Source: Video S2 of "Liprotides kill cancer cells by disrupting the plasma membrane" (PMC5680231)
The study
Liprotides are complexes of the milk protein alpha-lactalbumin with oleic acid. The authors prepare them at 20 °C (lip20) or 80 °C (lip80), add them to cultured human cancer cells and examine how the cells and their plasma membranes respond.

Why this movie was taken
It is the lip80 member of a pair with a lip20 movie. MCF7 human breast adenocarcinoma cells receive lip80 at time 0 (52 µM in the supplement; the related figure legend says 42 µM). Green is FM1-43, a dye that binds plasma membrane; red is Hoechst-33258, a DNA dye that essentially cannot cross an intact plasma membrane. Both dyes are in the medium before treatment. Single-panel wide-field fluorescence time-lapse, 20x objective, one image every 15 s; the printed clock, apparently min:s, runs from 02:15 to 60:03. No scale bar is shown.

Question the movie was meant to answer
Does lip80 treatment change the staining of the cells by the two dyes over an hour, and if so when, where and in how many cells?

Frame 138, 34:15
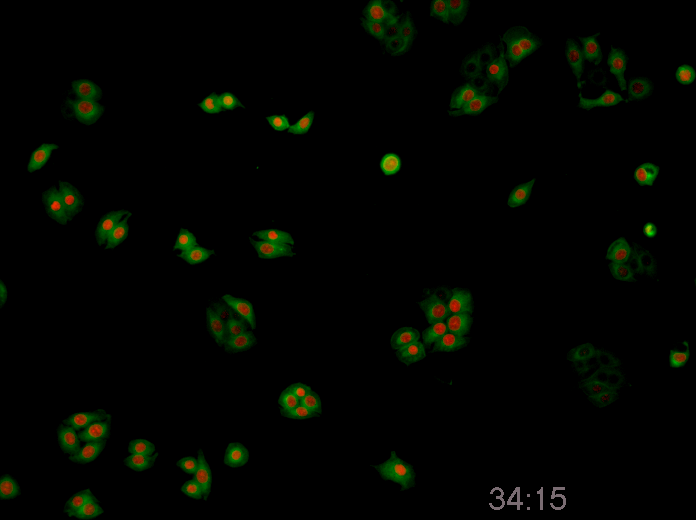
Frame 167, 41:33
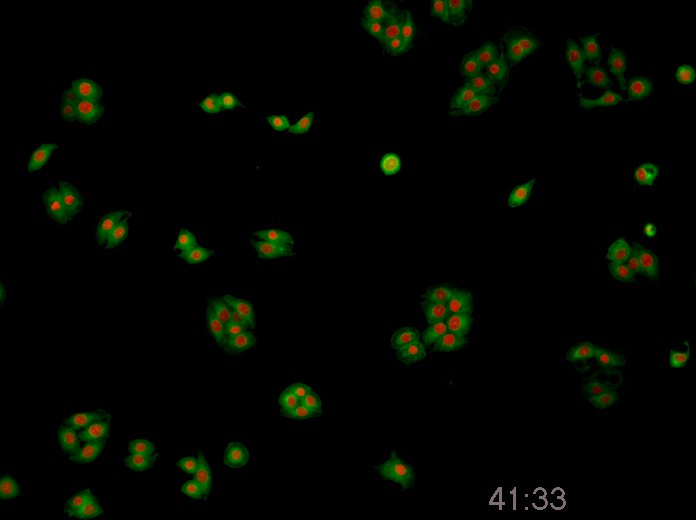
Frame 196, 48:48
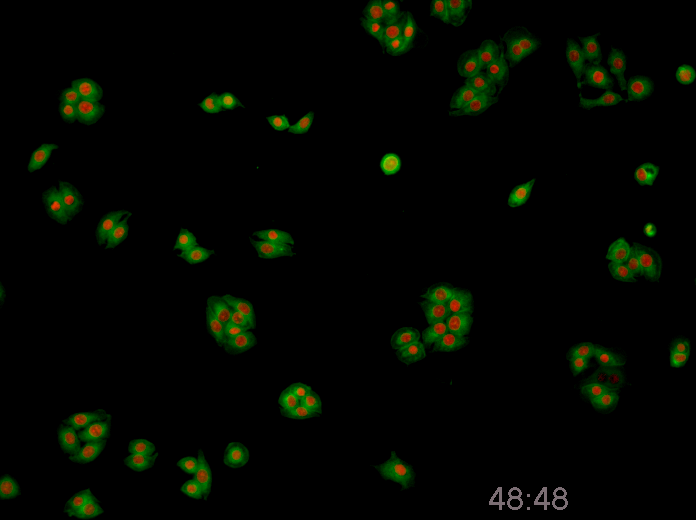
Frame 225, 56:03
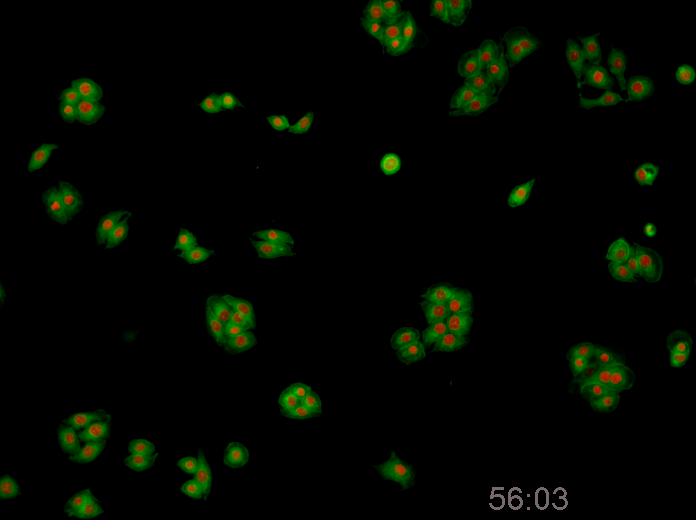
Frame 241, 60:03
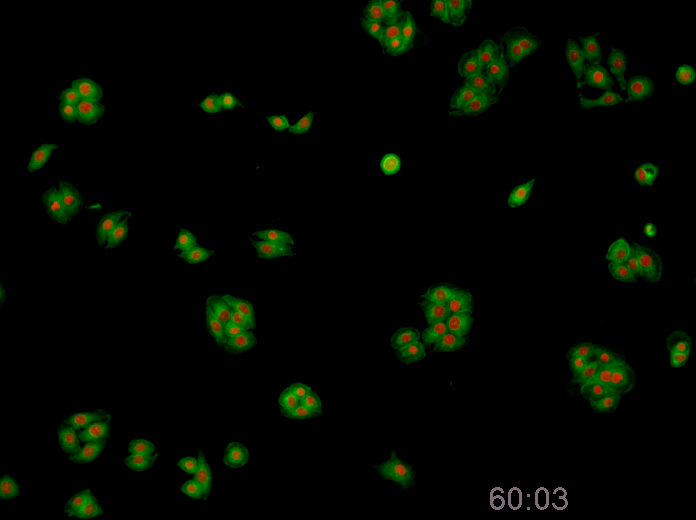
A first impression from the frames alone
Large smooth bulges seem concentrated in cells that lost their barrier late. Seen: the clear bulges belong to cells whose Hoechst entry began at about 37:30, 45:00 and 48:00, and a thin pale margin also appears above the top, late-staining cell of the island right of centre from about 50:00. The star-shaped cell and the first-stained pairs keep tight outlines for over 40 minutes after failure. Inference: longer exposure before opening may weaken membrane-cortex anchorage, or a smaller opening may admit water and ions while retaining protein, so that the cell swells. The notes describe the bulges but not this link to failure time. The number is small, and the pair beside the island right of centre, which failed earlier, also has a pale rim that may be a counterexample.

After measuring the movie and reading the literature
Late-failing cells more often form pale bulges
In one movie of cancer cells killed by a milk-protein and oleic-acid complex, pale membrane bulges appeared in 9 of the 18 cells whose membranes failed last and in 5 of the other 69, but an automatic measure did not confirm the link and its cause is untested.

Cells killed by membrane-disrupting agents often balloon. The first reader thought that the pale bulges in this lip80 movie belonged to cells that lost their barrier late. That claim needs unbiased scoring, control for neighbourhood and a repeat. The automatic scoring came out null (p=0.08 to 0.27), the neighbourhood control is marginal, and no other movie gives a statistical repeat. It rests mainly on my own partly blind scoring.

The bulges themselves are real. Pale lobes push out past the earlier cell edge, and kymographs show advancing fronts where two early control edges stay put. No drift was detected.

I took Hoechst onset from each nucleus and scored shuffled panels without onset times, knowing the hypothesis. Fourteen of 87 cells had a clear bulge. Nine were among the 18 latest cells, five among the other 69, and only one among the earliest 35. Median onset was frame 148.5 against 105. But half of the latest cells did not bulge, four bulges opened by frame 107, one of them among the largest, and an earlier cut at frame 110 is not significant (10/44 against 4/43, p=0.14).

Late cells also sit in larger islands (rho 0.55). Inside islands the link is marginal (p about 0.04). A regression with island size, free edge and area keeps it (p=0.007), but 14 events from 9 islands cannot carry much.

Lip20 shows two clear bulge sites beside late-opening cells, with no rate test. Without calcium there was no large bulge, but only 6 of 71 nuclei opened late, so this says little. The with-calcium partner stops at 35 minutes.

The cause is untested. Edge movement began before Hoechst entry in 7 of 10 traced cells, one depending on which nucleus owns the bulge, and at or after it in 3; all 10 finished afterwards. This would fit osmotic swelling through a partial leak, but dye build-up can mimic early edge movement. Weakened cortex, small openings and island geometry remain open.

Figs 2 and 4, the supplement and the text passages read do not mention bulges or per-cell timing. The nearest paper opened, on ShlA-type toxins, shows blebbing that an osmotic protectant reduces. What is left as new is only the link with failure time, which I did not find in print. It is a modest lead, for this field only, until scored independently.

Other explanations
1. Island context (about 30%): late cells sit in large cohesive islands. For: rho 0.55; 12 of 14 bulging cells are in islands of 3 or more. Against: onset keeps a marginal effect within islands (p about 0.04) and in the model.
2. Chance, loose scoring or non-independent cells (about 30%). For: 14 events in 9 islands, partly blind single scorer, null automatic measure. Against: the link survives without the four named cells (p=0.038), and islands with a bulge open later than those without (median 141 against 96, p=0.001).
3. Flat margins that only become visible. Rejected as a general account: smooth fronts advance while two early control edges stay put. It fits the left pair (onset 93/94), which the automatic measure flagged.
4. Drift or focus. No drift found in the frame pairs tested; brightness steps near frames 159 and 222 in some kymographs are unexplained.
5. Unequal watching time works against the finding, since early cells were watched longer. Brief bulges hidden in the haze before about frame 70 cannot be excluded.

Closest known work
Nearest that I opened: PMC6586354 (passages). ShlA-type pore-forming toxins make epithelial cells bleb and die, and sorbitol cut blebbing from 89% to 10%. Same: blebs of membrane-attacked epithelial cells, sensitive to osmotic protection. Differs: bacterial toxin, necroptosis; the passages read do not relate blebs to each cell's failure time. What is left as new: the within-field link between late barrier loss and bulging, under a liprotide.
PMC6024578 (passages): review; blebs isolate damaged membrane, and pores can end in osmotic lysis. Differs: no liprotide and no early versus late comparison in those passages.
PMC8293990 (opening only): osmotic swelling and blebbing in pyroptotic astrocytes; other trigger and cell type.
PMC2826418 (opening only): HAMLET perturbs artificial membranes.
Four searches, titles and abstracts only, found no paper linking bulges to time of barrier loss.

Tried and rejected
Automatic new-area scoring: no significant trend; it misses visible bulges and flags some brightening thin margins, so it neither supports nor refutes strongly. Flat-lamella account: fails on most kymographs. Calcium dependence: no large bulge in S4, but nearly all cells open early and its background is brighter, so little power. In lip20, several late pale areas first taken for bulges were whole cells not yet stained. Not done: a bulge-rate test in lip20 and a second scorer.

